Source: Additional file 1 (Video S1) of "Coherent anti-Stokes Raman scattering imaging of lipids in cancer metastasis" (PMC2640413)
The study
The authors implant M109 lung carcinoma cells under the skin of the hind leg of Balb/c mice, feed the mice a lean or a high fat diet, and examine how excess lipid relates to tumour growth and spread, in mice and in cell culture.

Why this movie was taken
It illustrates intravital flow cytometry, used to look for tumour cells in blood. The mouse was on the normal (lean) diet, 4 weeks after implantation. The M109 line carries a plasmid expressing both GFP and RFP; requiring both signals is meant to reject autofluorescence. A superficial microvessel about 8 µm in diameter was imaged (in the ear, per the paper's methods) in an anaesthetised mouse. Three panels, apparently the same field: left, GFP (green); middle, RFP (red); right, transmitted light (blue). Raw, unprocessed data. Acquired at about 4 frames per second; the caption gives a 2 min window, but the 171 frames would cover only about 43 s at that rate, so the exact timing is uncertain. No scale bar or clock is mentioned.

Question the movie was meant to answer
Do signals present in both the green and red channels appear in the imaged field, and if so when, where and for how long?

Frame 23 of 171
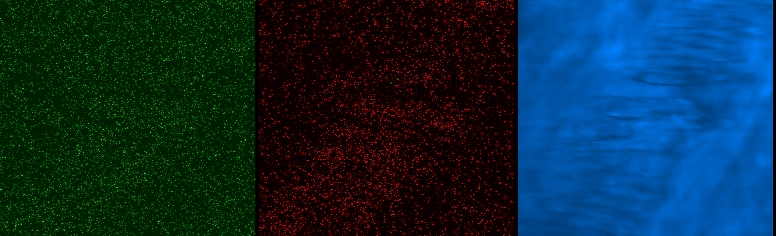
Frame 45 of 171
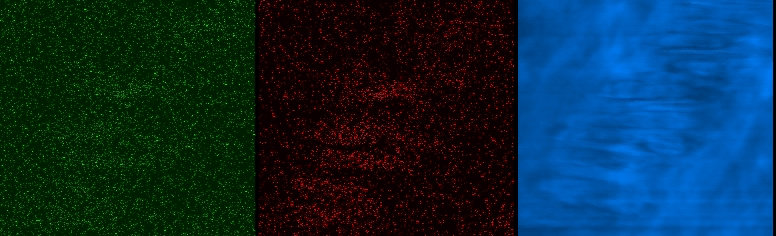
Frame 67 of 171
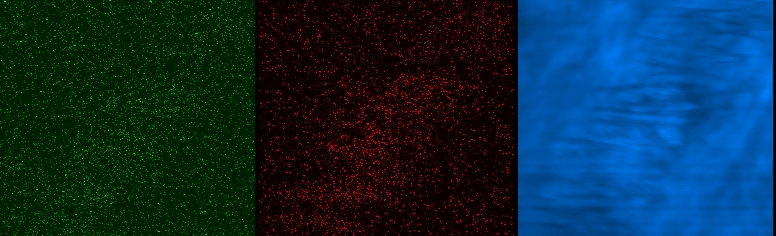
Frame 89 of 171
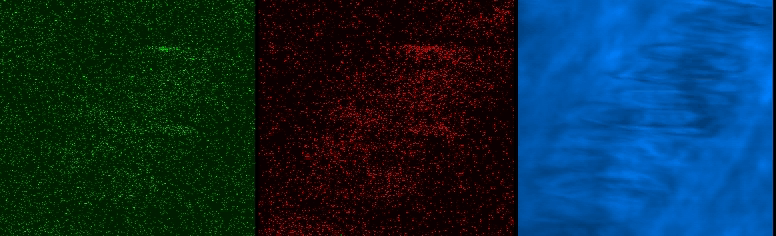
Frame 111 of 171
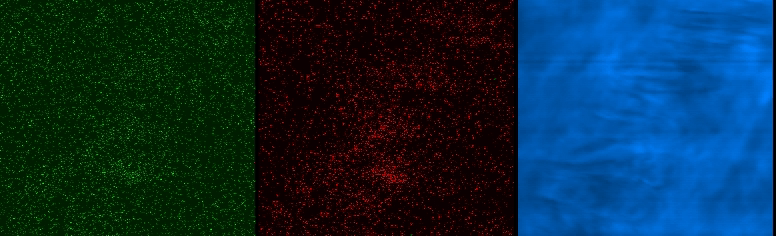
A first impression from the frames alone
Compact signals in both channels are too frequent to be mostly circulating tumour cells. Seen: compact RFP signals with a GFP partner recur from the first second to the last frame, only along the vessel. My earlier count was about 40 pairs in 38 of 171 frames. Most are much narrower than a whole carcinoma cell. Established: carcinoma cells in blood are normally rare, far rarer than leukocytes or platelets. Inference: most pairs are probably an ordinary blood component, a small particle, or broad autofluorescence recorded in both channels. If so, requiring GFP plus RFP does not reject background as intended, and tumour-cell counts made this way would be too high.

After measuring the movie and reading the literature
Frequent two-colour blood signals question tumour-cell counts
In a movie meant to show tumour cells passing through a mouse ear vessel, spots that are both green and red really are common, and the published rate implies more tumour cells than white cells in blood, so many spots may be something else, but no tumour-free movie exists to test this and their size does not settle it.

No tumour-free or single-colour recording exists, so what these spots are cannot be tested here. What can be tested is whether they are real, and they are. Of 40 strong red events in the vessel, 38 have a green partner in the same place and frame, where chance gives one. Starting from green, 38 of 38 have a red partner. Of 47 strong red events in the whole field, 40 lie in the vessel, 6 at its edge and 1 outside. They occur in 39 of 171 frames, nearly at random in time. The first reader's count is reproduced.

The statement that most are much narrower than a carcinoma cell holds only in part. I could fit 29 events, median width 26 px in a lumen of about 105 px. An evenly fluorescent 7 µm cell would be wider than 26-27 of the 29, and a 5 µm one wider than 14-21. A cell with a bright centre would look just as narrow. Recovered lean-diet tumour cells look evenly fluorescent, which favours smaller bodies, but size alone decides nothing.

The stronger argument is number. The paper itself plots about 7-17 tumour cells per minute at week 4 in a vessel carrying about 1000 cells per minute. From this movie I infer 2-6x10^7 events per mL, which does not depend on the disputed frame rate but does on vessel size and the flow correction. That exceeds the usual mouse leukocyte count, and a labelled-neutrophil measurement in the same organ gave 1.3x10^5 per mL.

The channels track each other (r=0.95). Broad autofluorescence or bleed-through would do this; so would a clonal line. Both lasers were on together, although the authors imaged other dyes sequentially to avoid cross-over. Later two-colour cytometry used single-colour cells to set its criterion.

Against this, Fig. 3's caption reports no tumour cells at week 1, which a constant host background would violate, and dual-positive cells were recovered from blood. The week-1 data are not plotted, and Fig. 1 schedules cytometry for weeks 2-4. Transmission shows no consistent body at the events.

My judgement: the observation is confirmed. For this one vessel, I put 50% on mostly host-derived or bleed-through signals, 20% on tumour fragments and 25% on whole tumour cells. That dual colour fails to reject background is plausible and unproven. False positives are a known problem in counting circulating cells; only this check of one published count is left as new, and the method's key reference could not be read.

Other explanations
1. Mostly whole M109 cells, about 25%. For: week-1 zero and rise; recovered dual-positive cells; authors report CTCs half the diameter of primary M109 cells; 25-28 of 29 fitted events are compatible with a 5-7 µm centre-bright cell under some settings. Against: inferred density above leukocytes; the recovered lean-diet cells shown (about 5 x 7 µm) fluoresce fairly evenly rather than at a bright centre.
2. Tumour-derived fragments carrying both proteins, about 20%. For: accounts for high number, linked colours and week-1 absence. Against: no direct evidence, no marker test, small size not proven.
3. Detector noise, codec or display artefact, about 1%. Against: pairing, vessel restriction, no negative peaks.
4. An even mixture with no majority class, about 4%.
Bleed-through of one fluorophore cannot be separated from host autofluorescence here and is counted in the best explanation.

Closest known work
Nearest: PMC11138342 (opened), two-colour in vivo cytometry that sets an amplitude-ratio threshold from single-fluorophore cells before accepting two-colour events. Same: two-colour events in flowing blood can be false without such a criterion. Differs: diffuse fibre instrument, clusters of two cell lines, no M109.
PMC11351726 (opened): mouse-ear line-scan cytometry of EGFP neutrophils; 6.6 µm, 1.3x10^5/mL; no tumour cells.
PMC6399281 (opened): sham controls and a false-alarm rate of 0.014/min; states CTCs are fewer than 100/mL.
PMC3908955 (opened): concedes autofluorescence and gates on 10-20 µm moving objects; one colour.
PMC3519750 (opened): first author's later patient CTC work with nuclear/CD45/cytokeratin staining; passages read do not revisit the mouse counts.
PMC8446013 (opened): dispute on CTC fluctuation, not identity.
PMC1913863, He 2007 (not available): key method reference, unread.
Left as new: only the check of this one published movie and its count against blood-cell numbers.

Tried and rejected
Size as proof of 'not a cell': dropped. A first test with filled discs favoured 2.5-3.5 µm, but centre-bright 5-7 µm cells reproduce the widths. The matched filter also favours compact events, and 11 of 40 events near borders were not fitted.
Transmission at events: no consistent dark or textured body (ranks 0.43 and 0.43, n=29), so neither whole cells nor particles are supported.
Wall margination: positions are spread across the lumen, so no platelet or leukocyte signature.
Haze: redder where transmission is dark (r=-0.35; -0.03 to 0.03 with shifted frames); absorption or refraction not separated.
Greener ratio of events than haze: not used, because red approaches its display ceiling.
Timing: tilt gives about 0.18 mm/s at 4 frames/s, which fits about 1000 cells/min (inference), but 2 min is not excluded. Corrected event rate at 43 s is about 34/min for z>7 and 13/min for z>10; the paper's threshold is unstated, so a direct comparison is loose.
Ten literature searches found no re-examination of these counts.

